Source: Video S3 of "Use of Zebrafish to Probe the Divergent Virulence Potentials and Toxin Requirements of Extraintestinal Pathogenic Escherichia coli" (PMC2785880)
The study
The authors inject different Escherichia coli strains into zebrafish embryos at 48 h post fertilization, either into the pericardial cavity (the fluid-filled sac surrounding the heart) or into the blood, and follow bacterial growth, host phagocytes and embryo survival. In the infection movies the bacteria carry a plasmid for constitutive expression of a short-lived GFP (green).

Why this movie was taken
It is the uninfected control for the infection movies. It shows live 48 hpf embryos that received no bacteria, viewed with dark field light, oblique light and green fluorescence; no GFP bacteria are present, so the green view is a control. It was filmed with a digital camera on a stereomicroscope. The zebrafish line (wild type or transgenic) is not stated for this movie. Views seem to follow one another rather than sit side by side. There are no labels, clock or scale bar in the frames seen; frame interval and scale are not given.

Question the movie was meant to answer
What do the pericardial cavity, heart, heartbeat and blood flow look like without infection, and what is seen in the green channel?

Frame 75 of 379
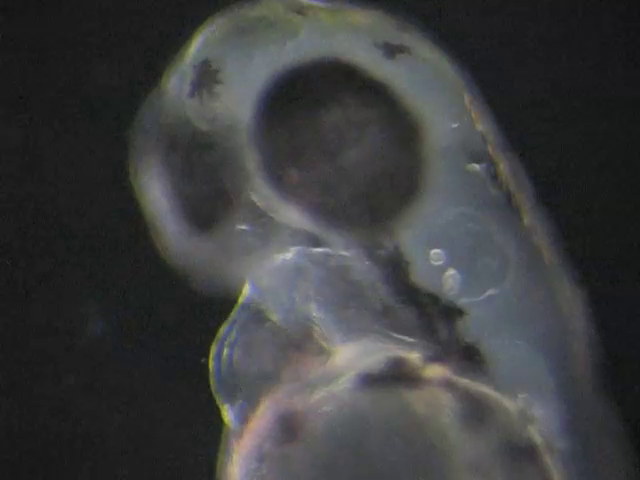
At 48 hours post fertilization the zebrafish embryo already depends on a working heart, held in a thin-walled, fluid-filled pericardial cavity between the head and the yolk. In embryos of this age, blood returns across the yolk in the common cardinal veins, enters the atrium, passes to the ventricle and leaves through the outflow tract to the gill-arch arteries and aorta. The cavity itself lies outside the circulation, so bacteria injected there meet few phagocytes at first, and macrophages and later neutrophils have to migrate in. This uninfected embryo sets the baseline for that space: its clarity, the heartbeat, the blood flow and any light the tissue emits without GFP bacteria.

Here the embryo looks healthy and on schedule, with heavily pigmented eyes, branched melanophores on the head and two otoliths in the ear vesicle. The pericardial wall forms a smooth, modest bulge over clear fluid, without obvious swelling or cloudiness, which argues against oedema or a dense cell infiltrate. The reddish tint where the cavity meets the yolk is probably haemoglobin-bearing blood near the heart's venous inlet. The heart chambers are translucent and hard to outline in this dark-field view, and a single frame cannot show beating or flow.

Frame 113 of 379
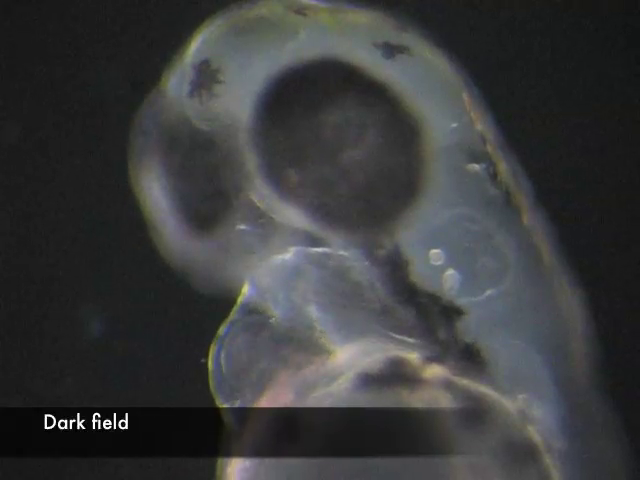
The heart beats regularly, and blood shifts back and forth inside it while the rest of the embryo stays still. Blood tint collects alternately in the part of the heart near the yolk and in the part against the front pericardial wall, which is fullest three times here, about 15 frames apart. When the front part fills, within about three frames, its edge bulges almost to the wall; it empties over a further seven or eight, and a dark, fluid-filled gap opens there. This repeated swap fits atrium and ventricle filling in turn, the front chamber probably being the ventricle, though their boundary is too faint to be certain. It also supports the earlier reading of the reddish tint as blood.

At 48 hours the heart is known to beat about 137 times per minute at 27 °C [PMC13262856], driven by pacemaker cells at the venous inlet. The steady spacing fits one pacemaker in control. Without a frame interval the count cannot be turned into a firm rate, but at ordinary video speed, about 30 frames per second, it would mean two beats per second, slightly below that value. The pericardial wall keeps its shape and the fluid stays clear, so the chambers move freely, without visible swelling or cell build-up.

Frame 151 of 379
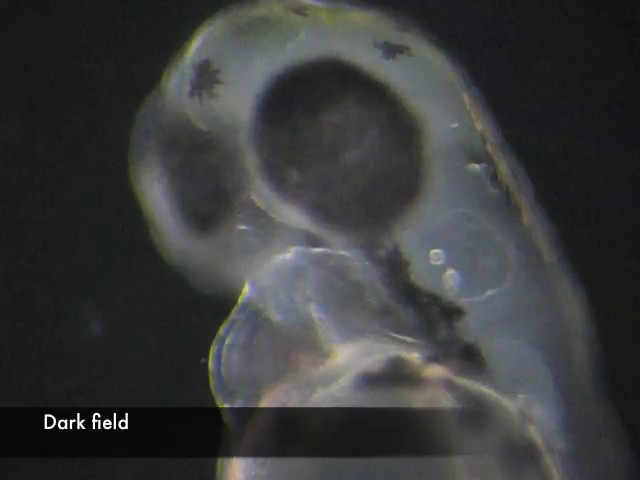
The heart keeps beating at the same pace, handing blood from one chamber to the other. Reddish blood builds up beside the yolk while the front of the cavity looks dark and empty. That patch then fades within two or three frames as the front chamber rounds out and turns pink against the pericardial wall. Two such swaps are completed, again about 15 frames apart, and by the end a third is only starting: the front chamber's edge is rounding out, but most of the tint is still on the atrial side. The matched loss and gain support the earlier reading of an atrium near the yolk emptying into a ventricle in front, though valves and flow direction are not resolved.

Underneath, a wave of electrical excitation probably spreads from atrium to ventricle, slowed at the canal between them so that the ventricle fills before it contracts. In zebrafish this conduction delay is known from about 36 hours [PMC8558220]. At about 48 hours, endocardial cells in this canal are known to be still building the valve, so the sequence of contraction matters for forward flow.

The pericardial outline and clear fluid are unchanged, as expected of a healthy, uninfected baseline.

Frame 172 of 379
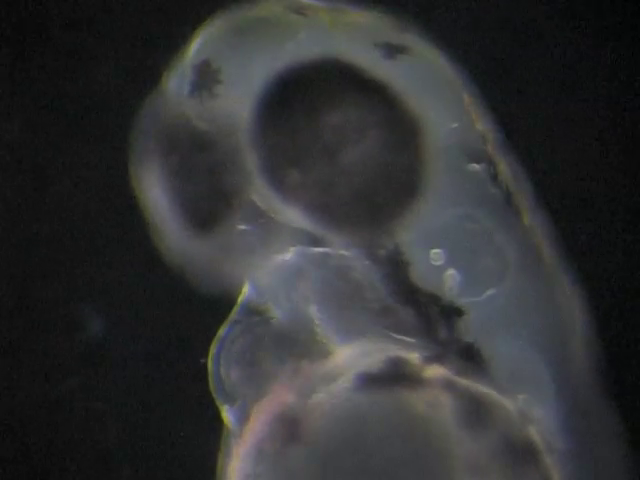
The embryo keeps returning blood to the heart over the yolk surface, and the heart keeps beating. With the caption gone, a reddish band shows along the front of the yolk, running up toward the heart. It stays through successive beats, while its heart-side end strengthens and then shrinks back as pink tint appears in the front chamber, by the pericardial wall. That chamber then turns greyer again.

The band is probably blood in a common cardinal vein, which at this age spreads as a wide, thin sheet over the yolk and drains into the venous inlet. If so, some of the tint I earlier placed in the atrium probably lies in this vein and inlet. A steady venous supply with pulsing at its heart end fits an atrium that fills and empties each beat, though single blood cells and flow direction are not resolved.

The pericardial wall and fluid look unchanged; the final dimming affects the whole view, so it does not mean less blood.

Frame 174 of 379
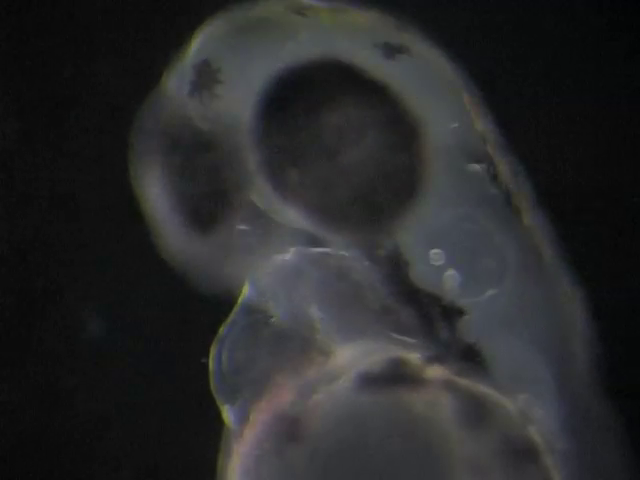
The heart passes through part of one beat here: the front chamber, probably the ventricle, empties while the atrial side refills from the yolk. The faintly pink-grey, rounded chamber against the pericardial wall gives way to darker fluid. At the same time, reddish tint spreads from the heart-side end of the venous band into the adjoining part of the cavity, and the band itself stays put. Although the whole view dims, dimming alone would not make tint appear in a new place, so this redistribution probably reflects blood movement.

The likely mechanism is that ventricular muscle shortens as its calcium rises, driving blood out, while the atrium relaxes and takes in venous blood. The fact that both changes occur together fits alternating chambers, but the outflow and the canal between them remain unresolved.

The pericardial outline shows no change. The continuing dimming probably comes from the lighting or a transition between views, and says nothing about the heart weakening or about green emission.

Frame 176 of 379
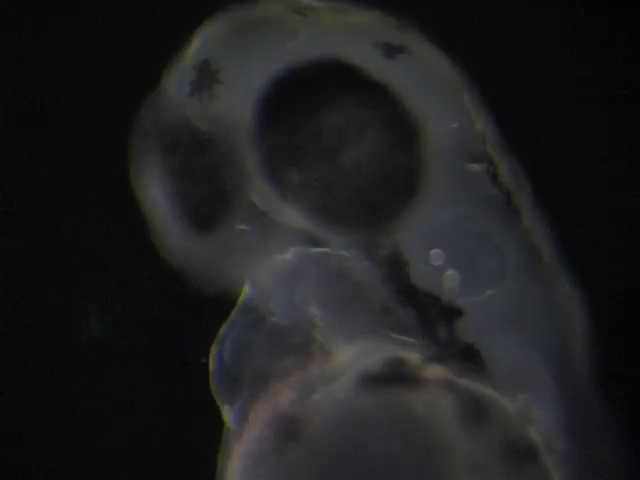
The heart appears to remain in the same part of its beat, with the atrial side still taking in blood while the front chamber, probably the ventricle, stays small. The reddish tint at the heart end of the yolk band looks slightly broader and reaches a little further along the cavity border, and dark fluid still fills the space behind the front pericardial wall. This change is barely above the frame-to-frame variation, so it offers only weak support for continued atrial filling and no new evidence of a ventricular beat.

The persistent band fits a vein that holds blood throughout the cycle, probably letting the relaxed atrium refill without waiting for each ventricular stroke. The pericardial outline is unchanged. The whole embryo keeps darkening evenly, which points to a lighting change or fade rather than to loss of blood, and green emission still cannot be judged.

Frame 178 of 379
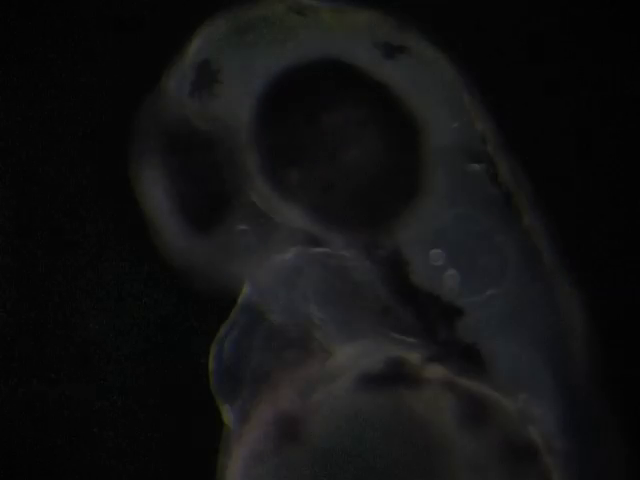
The heart and its venous inlet show no clear new phase of the beat: reddish tint, probably blood, still lies along the yolk vein and beside the atrial side, while the space behind the front pericardial wall remains dark. With so few frames and fading light, a small movement of the chambers could be missed, so the lack of visible change does not mean that the heart has paused.

The embryo's yolk and the top of its head now look faintly greener as the reflected light falls away. This could be the start of a dissolve into the green-fluorescence view, where yolk is known to autofluoresce in zebrafish embryos. The fluid outside the embryo also shows a weak greenish grain, however, so camera noise or background light may contribute. No discrete green source appears in the pericardial cavity, as expected without GFP bacteria, but the fading image is not yet a fair test of tissue emission.

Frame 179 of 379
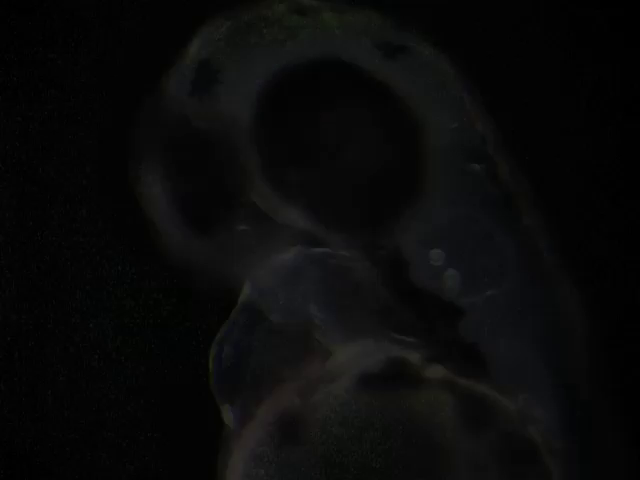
The heart shows no readable new phase over this single frame step. Blood tint still marks the yolk vein and its heart end, and the cavity behind the front pericardial wall stays dark and clear. The tint looks a little narrower, but the light has fallen so far that this cannot be taken as the atrium emptying.

As the reflected light drops, a weak, grainy signal over the yolk and the top of the head becomes relatively more noticeable, while the pigmented eye stays black. This modestly supports a dissolve into the green view. Yolk is known to autofluoresce, and eye melanin would absorb light, so such a pattern needs no GFP. Similar grain in the fluid outside the embryo means that camera noise or background still contributes. No discrete source stands out in the pericardial cavity, but a fair test needs the full green view.

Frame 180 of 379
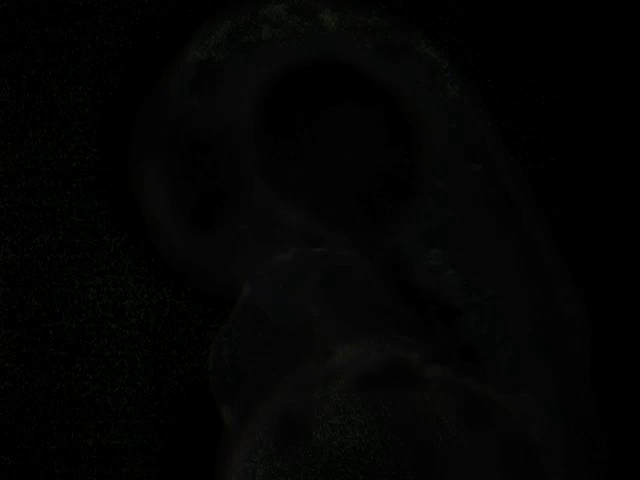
The heart's activity can no longer be read: almost all reflected light has gone, and the blood tint that marked the yolk vein and atrial side has sunk below what the camera records. This loss within one frame step reflects the transition between views, not emptying of the vein or a pause in the beat.

What remains fits weak light from, or scattered by, the embryo's own tissue. Grainy signal persists over the yolk and is strongest along the top of the head, while the pigmented eye stays dark. Yolk is known to autofluoresce, and the head patch could include pteridine-bearing xanthophores, which spread over the dorsal head at about this age, but neither source is identified here. A comparable grainy patch lies in the fluid outside the embryo, so background still limits this reading.

The pericardial cavity shows no discrete emitting source, consistent with no GFP bacteria, though a dim, brief frame is weak evidence of absence.

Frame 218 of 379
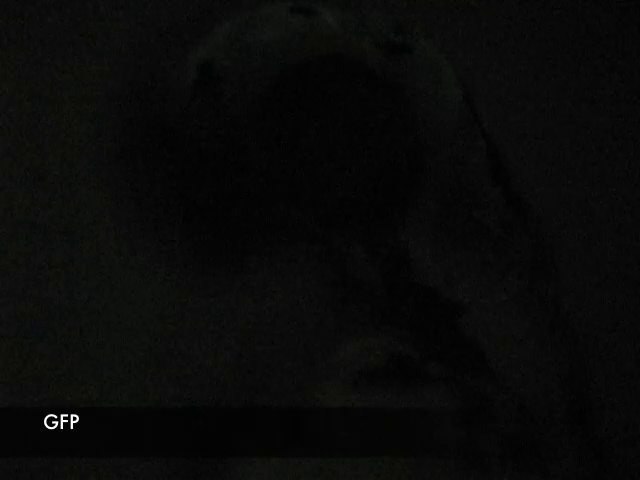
The uninfected embryo, now in the full GFP view, shows only weak, diffuse light, with no discrete bright source in the pericardial cavity or heart. The cavity is no brighter than most of the fluid outside, so this dim, noisy view sets a background level for the infection movies but could still miss a very faint source. Much of the light is nearly neutral in colour and also fills the fluid outside, so it is probably stray light against which the embryo stands out in silhouette.

The top of the head is brighter than the fluid beside it and is broken by sharp dark spots that are probably melanophores. A steady patch beside pigment cells at the surface fits autofluorescence from skin or from pteridine-bearing xanthophores, although scattered light is possible. Melanin probably also explains the black eyes and the dark tracts behind the eye and along the back, because it absorbs light strongly.

The yolk shows a faint crescent at its border and, where the caption leaves it uncovered, is at least as bright as the head. The heart goes on beating: although no movement is obvious by eye, brightness in the two chamber areas rises and falls in opposite phase about every 15 frames, as blood and chamber walls change how much stray light they pass. This faint pulse stays in the heart and is not GFP.

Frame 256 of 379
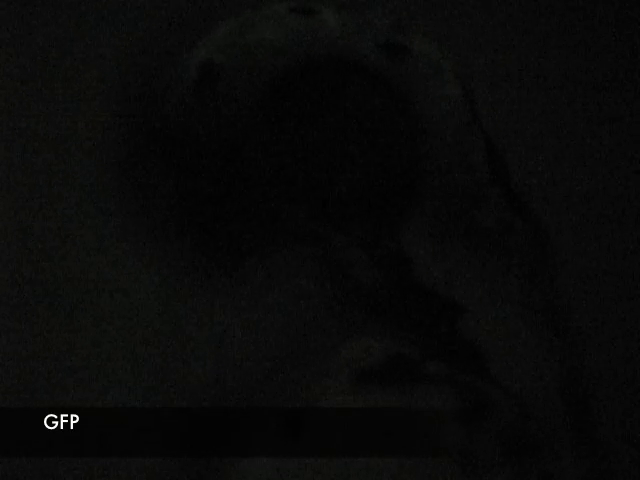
The uninfected embryo shows no clear change in the GFP view: no discrete source appears in the pericardial cavity or heart, and none drifts with the blood. The dorsal head and the uncovered yolk stay the brightest tissues, with no marked brightening or fading, as expected of autofluorescence or scattered light from fixed tissue. The weak patch in the fluid outside the embryo is background and noise, not tissue emission.

The eyes and the dark tracts behind them and along the back also hold their shape, which supports stationary melanin as the absorber. Haemoglobin absorbs blue light too, so blood could contribute to the dark patch just inside the yolk crescent, but that patch does not visibly pulse.

The heart still beats, in the same rhythm of about 15 frames, as a very faint alternation of brightness between the two chamber areas. It is lost in noise in any single frame and shows only when the pulse is followed over several beats. Blood and moving walls probably modulate background light here, with no need for emission from the heart. This steadiness strengthens the background baseline, though such a dim view could miss a few faint bacteria.

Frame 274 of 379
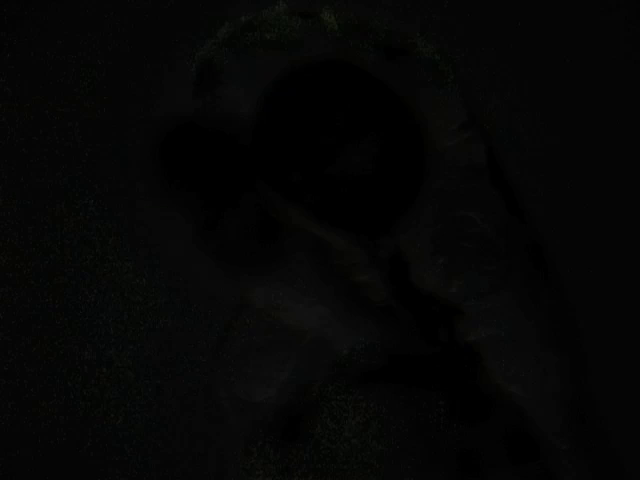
The uninfected embryo adds no new light source in the GFP view: through most of this interval its pericardial cavity and heart stay free of any discrete source, and the dorsal head remains steady. As the caption clears, more of the upper yolk comes into view, about as bright as the head and well above the cavity, interrupted by a dark spot that is probably a melanophore. Yolk autofluorescence is plausible, though a similarly bright patch in the outside fluid means stray background light could account for much of it.

In the last frame, returning light begins to show eyes, ear and a pale, rounded structure in the pericardial cavity, probably a heart chamber. This abrupt appearance reflects tissue scattering in a dissolve to another view, not GFP or autofluorescence switching on. Nothing indicates that the heart has changed its emission, and one mixed frame cannot show its beat or flow.

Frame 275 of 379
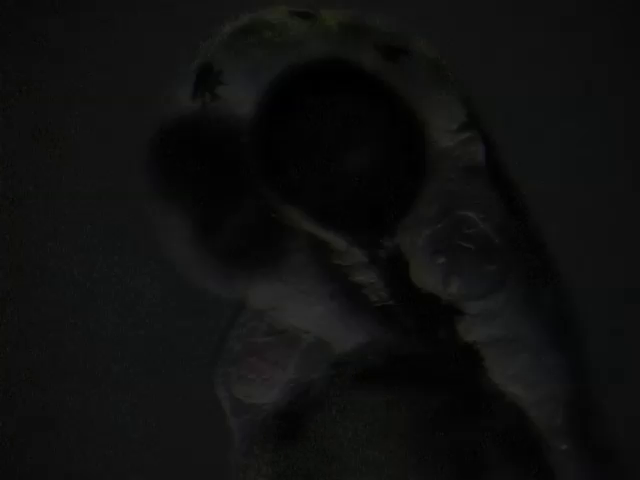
The heart becomes readable again as oblique light returns. A rounded chamber with a faint pink tint, probably blood in the ventricle, lies just behind the front pericardial wall. A pale oblique edge separates it from a greyer compartment toward the yolk and head, which could be the atrium or only pericardial fluid.

Its sudden clarity comes from the dissolve, as heart muscle, wall and blood scatter or absorb the side light. One frame step shows neither filling nor contraction, but blood in the chamber fits a heart that kept working through the GFP view.

The pericardial wall is thin and smooth and the cavity shows no obvious swelling, as in the dark-field baseline. The yellow-green tint over the dorsal head probably combines the fading GFP view with yellow pigment in the skin, since one small patch beside a melanophore is distinctly yellow. No discrete source overlies the heart.

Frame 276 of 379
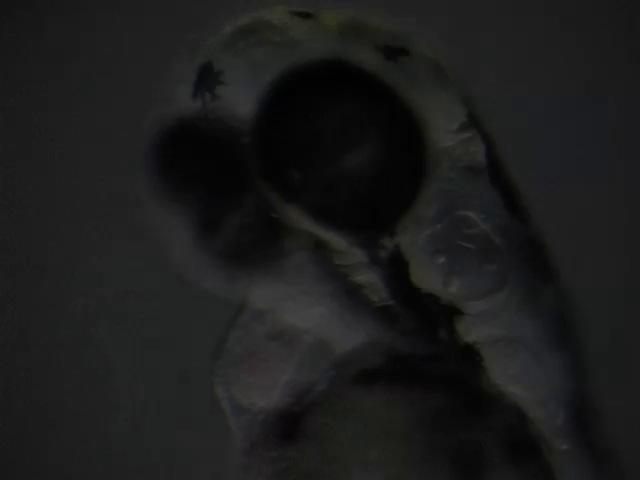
The heart shows a possible small change of phase. The pink tint in the front chamber, probably ventricular blood, looks paler and more spread out, and the oblique edge that set this chamber apart from the greyer compartment is less distinct. A moving chamber wall could do this, since heart muscle shifts and changes its angle to the side light within each beat. The whole embryo is also brightening as the dissolve proceeds, however, so one frame step cannot show whether the ventricle is filling or emptying.

The stationary tissues simply become clearer: the ear vesicle, the branched head melanophores and the dark eyes hold their shape, with melanin still absorbing most of the light. A dark patch where the yolk meets the cavity could be pigment, shadow or blood near the venous inlet. The pericardial wall stays thin and smooth, without swelling, and the remaining dorsal head tint carries no new information about GFP.

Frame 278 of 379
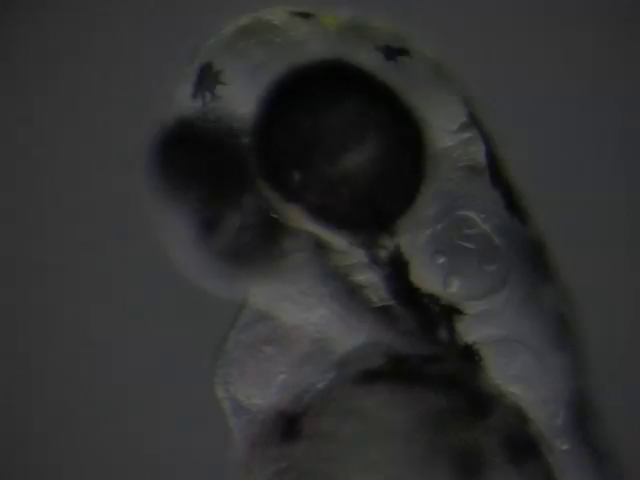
The heart probably begins to empty its front chamber, which I take to be the ventricle. Pink tint, probably blood, first gathers into a small, stronger patch near the middle of the chamber, then becomes paler and spreads toward the head side, while the compartment behind it starts to gain a trace of pink. Steady brightening would not by itself lower the tint in one compartment and raise it in the other, so this fits early ventricular contraction with the atrium starting to refill. It also strengthens the possible phase change in the last note. The shift is small, and compression of colour in so dim a view could contribute, so ejection is probable rather than certain.

A small reddish-orange spot along the lower margin of the eye becomes clearer and stays put. It may be blood in a vessel supplying or draining the eye, but no flow is visible and pigment is possible; it was already faintly present, so the returning light probably revealed it.

The pericardial wall keeps its smooth outline, with no sign of swelling.

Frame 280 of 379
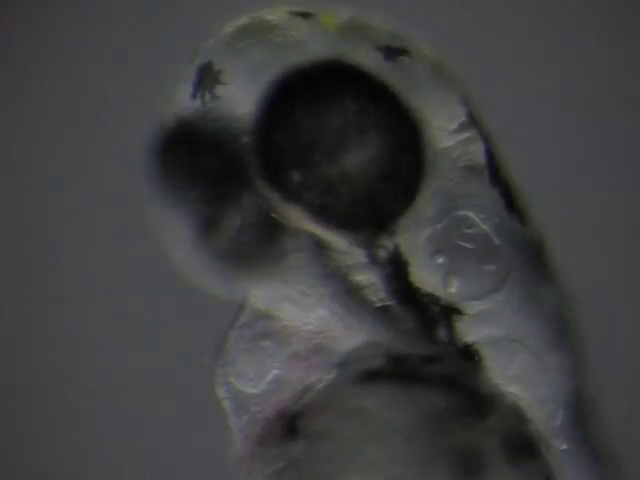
The heart moves through a clearer part of a beat: the front chamber, probably the ventricle, empties as blood gathers behind it. Its centre loses its pink tint and becomes a smaller, greyer, sharply bordered shape near the front pericardial wall, while pink appears in the compartment toward the head and yolk and along the yolk border. Most of this happens in the last frame step. Returning light could reveal more colour everywhere, but it would not remove tint from one chamber while adding it to another.

The swap matches the dark-field view, and probably reflects ventricular muscle squeezing blood out while the relaxed atrium fills from the yolk vein. It makes the rear compartment, which I thought might be only fluid, more likely to be the atrium. Some of the tint nearest the head could instead be blood in the outflow tract, since neither valves nor flow direction are resolved.

The pericardial wall keeps its outline, so the chambers change within an unswollen sac.

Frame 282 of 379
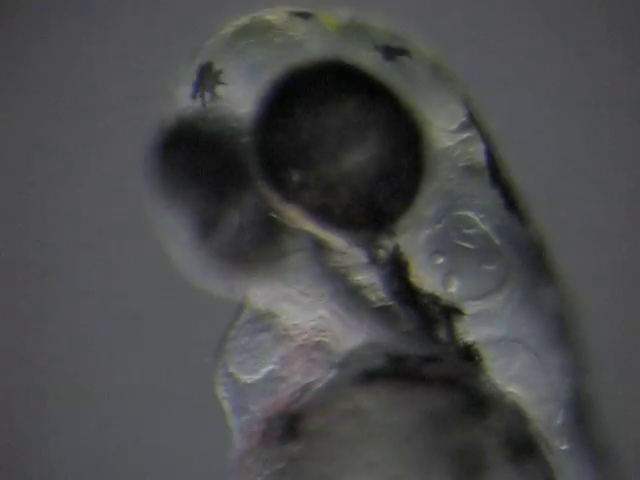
The heart stays in the phase where the front chamber, probably the ventricle, is emptied while the atrial side fills. The front chamber remains small, grey and sharply bordered, with a fluid gap between it and the yolk. Over both frame steps the pink in the compartment behind it deepens into a compact patch. Returning light strengthens colour generally, but the front chamber brightens without turning pink, so blood is probably collecting in the relaxed atrium. Venous pressure probably drives this filling while the ventricular muscle is still shortened or only starting to relax, and the closed or narrowed canal between the chambers would limit backflow. Neither the canal nor flow direction is resolved.

The spot along the lower eye margin now looks more yellow-orange than red, so my suggestion of blood there is weaker; pigment or side-lit tissue is at least as likely. The pericardial wall stays smooth, without swelling.

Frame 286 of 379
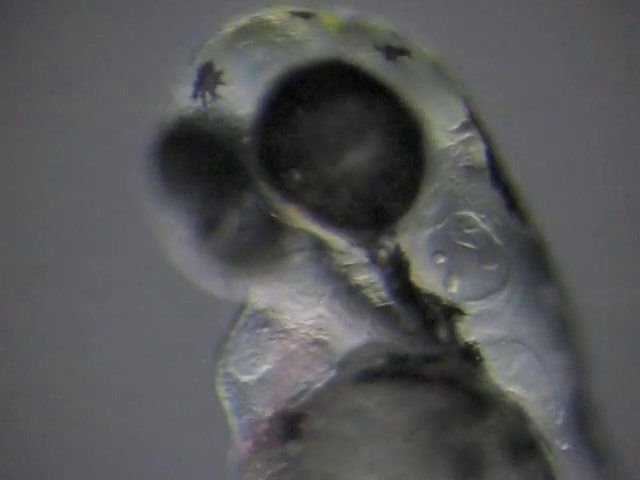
The heart holds its atrial-filling phase for most of this interval, then probably begins to pass blood forward in the last frame step. At first the front chamber, probably the ventricle, stays grey and sharply bordered while a compact pink patch, probably atrial blood, sits behind it. Then the ventricle's border toward the yolk softens and shifts, and the pink becomes broader and paler, reaching closer to the ventricle. The lighting has almost stopped changing by now, so moving heart walls and blood explain this better than the dissolve does.

The probable cause is that a new wave of excitation has reached the atrial muscle, which starts to shorten as the ventricle relaxes and opens to receive blood. The ventricle has not clearly turned pink, however, so its relaxation alone could account for the change. The canal between the chambers is still unresolved.

The pericardial wall keeps its smooth outline while the chambers move within it, with no swelling.

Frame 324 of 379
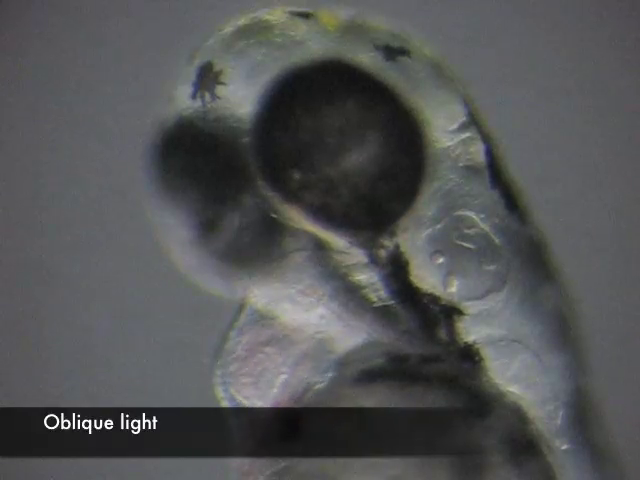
The heart now beats in plain view, with blood alternating between two chambers in three regular beats. The front chamber, which I still take to be the ventricle, swells and turns pink close to the pericardial wall while the compartment behind it goes grey and clear. The ventricle then shrinks to a small, grey, sharply bordered shape as pink returns behind it. It is fullest three times, 15 to 16 frames apart, and ends this interval still large and pink, just past the third filling. The first filling here supports the forward passage suggested in the last note, and the repeated swap makes the rear compartment very probably the atrium. The rhythm matches the dark-field one, as expected of an undisturbed pacemaker.

Atrial contraction probably fills the relaxed ventricle, whose own contraction then ejects the blood while the atrium refills. As one chamber expands where the other shrinks, their combined volume changes less than either alone, and pericardial fluid probably moves into the space left. This would explain why the thin wall barely changes shape.

Valves and outflow remain unresolved. The cavity stays clear and unswollen, a healthy baseline for infected hearts.

